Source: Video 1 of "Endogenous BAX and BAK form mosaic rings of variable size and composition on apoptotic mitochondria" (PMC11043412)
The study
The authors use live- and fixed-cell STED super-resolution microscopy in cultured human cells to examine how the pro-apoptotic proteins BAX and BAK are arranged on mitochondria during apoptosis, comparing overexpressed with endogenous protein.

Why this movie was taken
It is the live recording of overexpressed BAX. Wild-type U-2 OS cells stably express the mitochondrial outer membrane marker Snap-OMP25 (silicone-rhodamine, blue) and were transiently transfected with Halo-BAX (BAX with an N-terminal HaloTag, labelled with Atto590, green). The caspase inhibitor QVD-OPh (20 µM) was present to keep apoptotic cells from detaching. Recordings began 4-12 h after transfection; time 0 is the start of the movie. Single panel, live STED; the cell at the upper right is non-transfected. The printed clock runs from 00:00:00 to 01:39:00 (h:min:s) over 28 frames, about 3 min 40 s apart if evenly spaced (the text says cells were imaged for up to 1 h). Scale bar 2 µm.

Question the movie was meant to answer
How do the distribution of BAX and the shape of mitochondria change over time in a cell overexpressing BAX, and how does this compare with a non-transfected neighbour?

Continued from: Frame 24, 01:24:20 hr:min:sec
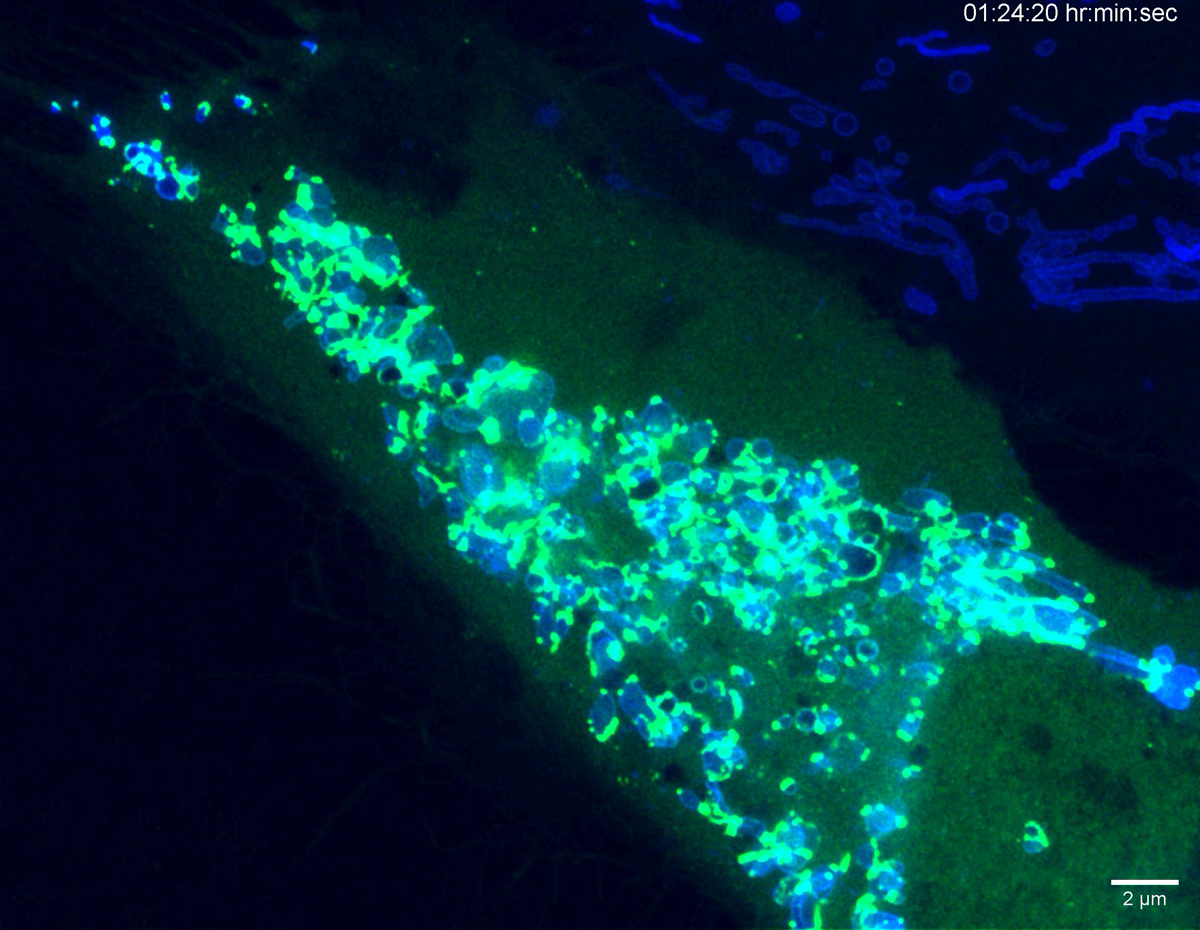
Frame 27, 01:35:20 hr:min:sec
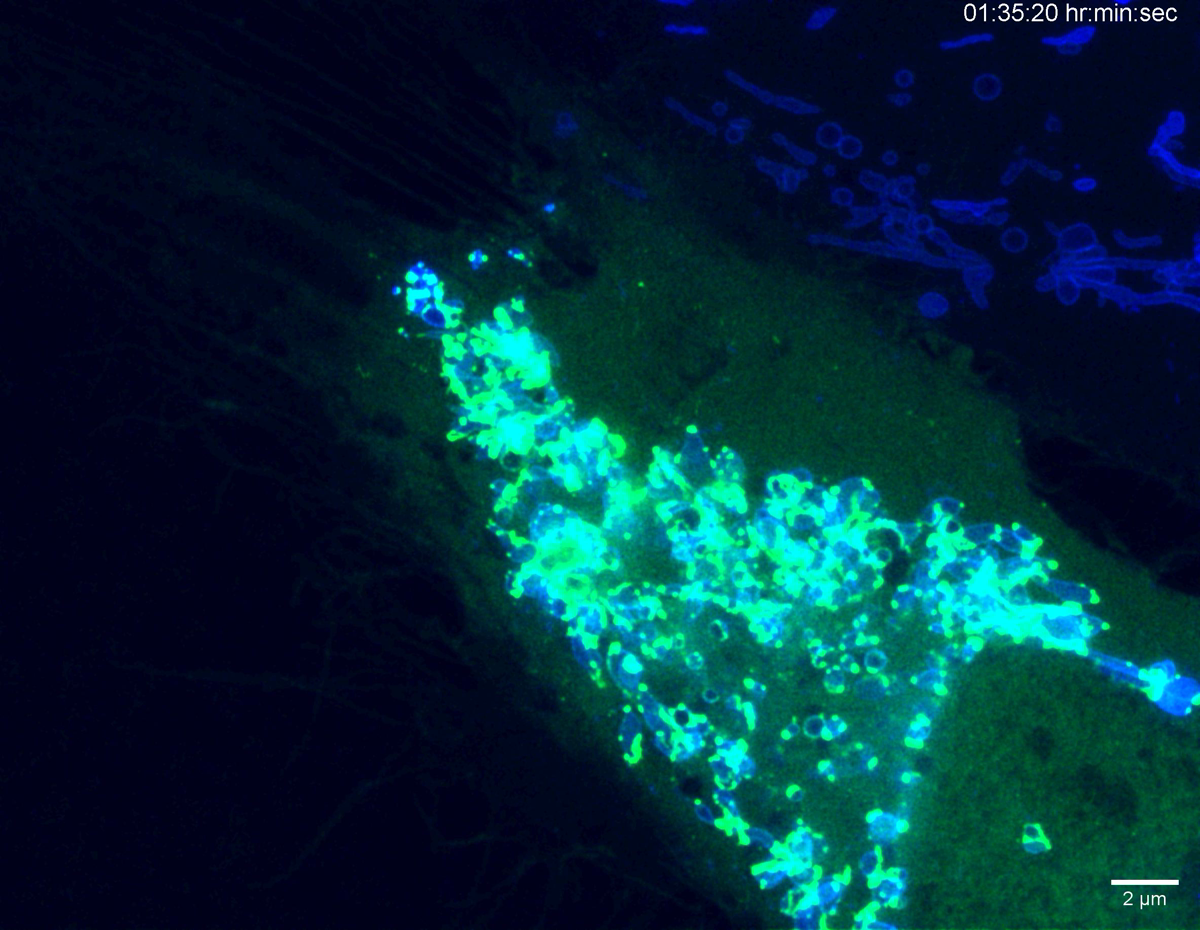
The transfected cell's retraction accelerates, dragging its mitochondria toward the cell body. The tip chain travels about 9 µm in 11 minutes, in steps of roughly 2.3, 3.1 and 3.6 µm, while mitochondria beside the nucleus barely move. Behind it, cytosolic Halo-BAX thins to a faint haze among long parallel strands, which supports retraction fibres: the margin is probably peeling off the substrate under actomyosin tension, with attachments failing progressively. Caspase-independent loss of energy after mitochondrial damage could weaken adhesion, but this movie cannot test that.

The tapered-end remnants are compressed into a compact mass, so their apparent fusion into BAX-rich blocks probably reflects crowding and overlap more than new recruitment; the total bright BAX area no longer grows. Near the nucleus, where movement is small, BAX ribbons and OMP25 bodies change little and a few dark compartments remain, so remodelling is close to its end state.

The neighbour now shows more rings and short pieces. Between 84 and 88 minutes one long tubule appears to break, leaving a short fragment near its former tip while the rest recoils into a hook toward the edge of view. Fission with mild imaging stress could explain this, but its mitochondria form no caps or crescents.

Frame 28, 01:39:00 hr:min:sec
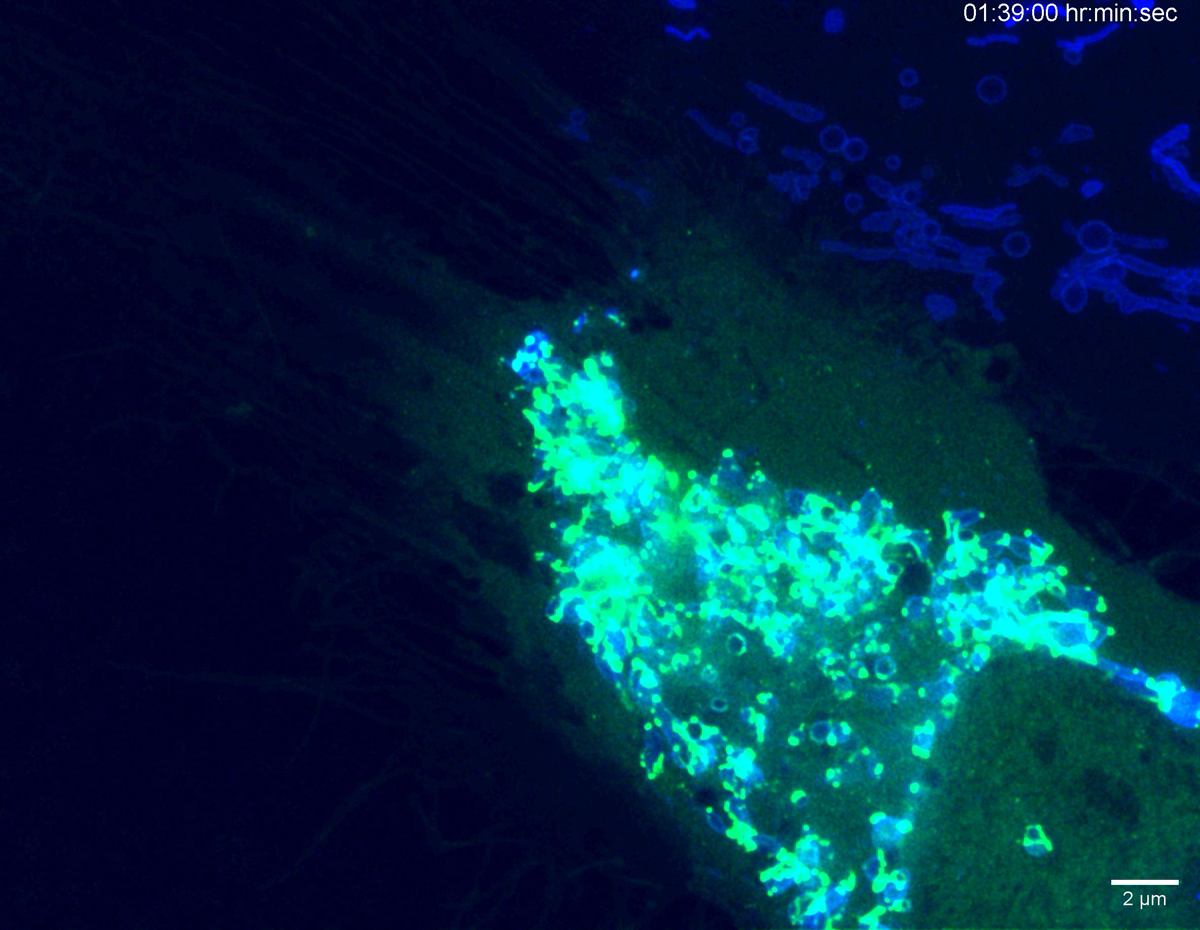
The transfected cell keeps retracting, but the pull no longer accelerates. The tip mitochondria move another 4 µm or so toward the cell body, matching the previous step, while mid-cluster ones shift a little over 1 µm and those beside the nucleus hardly move. The cytoplasm is therefore being compressed against a nearly fixed perinuclear region, probably by actomyosin tension as adhesions fail. The gap between tip and central groups closes, and small outlying mitochondria travel with the tip.

Crowding obscures individual organelles there, so denser BAX cannot be read as new assembly. In the looser region, one partial BAX border now appears as a complete ring around a dark lumen; this could be oligomers closing around an opening, or the organelle tilting. Halo-BAX remains in the cytosol, so conversion to assemblies is incomplete.

The neighbour retains tubules alongside distinct OMP25 rings, but still shows no crescents or collapse. Opening and collapse therefore track with BAX overexpression, although mild stress in the neighbour remains possible.

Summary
Activated BAX normally moves from the cytosol into the mitochondrial outer membrane, oligomerizes and permeabilizes it. At 0 min Halo-BAX is largely diffuse, but mitochondria are already fragmented and swollen, with the heaviest BAX patches at the tapered end. By 11 min most mitochondria are spherical. By 25 min many have lost outer membrane from one side: OMP25 retreats to caps beside enlarging compartments that exclude Halo-BAX. BAX strings and arcs line many of the borders, and complete BAX rings about 0.9 µm across encircle dark lumens at the tapered end. These compartments are probably herniated inner membrane, though no inner-membrane or matrix marker shows it. The first collapses occur by about 25 min, the largest compartments follow from 33 min, and by 55 min collapse predominates and BAX forms ribbons on crumpled remnants. BAX bands then thicken and become more continuous. The margin facing the neighbour draws back slowly from about 40 min; from about 70 min the tapered end retracts too, accelerating until about 95 min and crowding its mitochondria toward the nucleus. Caspase inhibition may have kept the cell attached long enough to show these stages. Mitochondria progress unsynchronised, and some cytosolic BAX remains at 99 min.

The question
The movie answers this clearly for the two cells shown. BAX goes from a diffuse pool with patches (0 min) to spots, rings, arcs and strings at outer-membrane borders (11:00-25:40), then ribbons and dense bands (55:00 onward). The brightest BAX area grows about sevenfold by 70 min, before the strongest crowding, while the cytosolic signal falls by roughly a fifth from 33 to 70 min and the nuclear signal changes little. Mitochondria round up, open and collapse. One isolated mitochondrion over the nucleus supports real recruitment: it has little BAX at 0 min, a cap by 25:40 and extended deposits by 55:00, without crowding. The neighbour stays mainly tubular early, then gains OMP25 rings gradually (about three by 48 min, six or more from 84 min) and short pieces, but no caps or collapse. Causation is only partly established: there is one cell of each kind, no Halo-only control, the earliest BAX recruitment was missed, and the neighbour's endogenous BAX is unlabelled. Band growth after about 84 min is confounded by crowding.

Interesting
1. Dark compartments enlarge, then collapse within minutes (about 22–70 min), and BAX rings narrow and buckle as they do. Herniated inner membrane may rupture or deflate; extruded inner membrane becomes permeable in other caspase-inhibited cells (PMC6120664). I am fairly confident of the collapse, less so of its cause, because the optical section is thin and at least one organelle seems to turn in it. Volumetric live imaging with inner-membrane and matrix markers, then correlative electron microscopy, would test this.

2. BAX load does not simply predict opening. The very large sphere with thick BAX caps swells to about 2.9 µm and still looks closed at 25:40 while less heavily decorated neighbours open. Membrane tension, cristae state or BAX arrangement may set the timing. My confidence is moderate, since an opening could lie out of plane. Per-mitochondrion BAX counts, tracked in 3D alongside cytochrome c release and osmotic changes, would help.

3. The cell retracts late despite QVD-OPh, leaving long strands. Caspase-independent contractility or adhesion loss, perhaps from energy failure, could explain it. I am confident of the retraction, not the cause; phototoxicity is possible, especially as the neighbour develops rings from about 48 min. Unimaged controls, ATP sensors, myosin or ROCK inhibition, adhesion markers and a check of caspase activity would separate these.

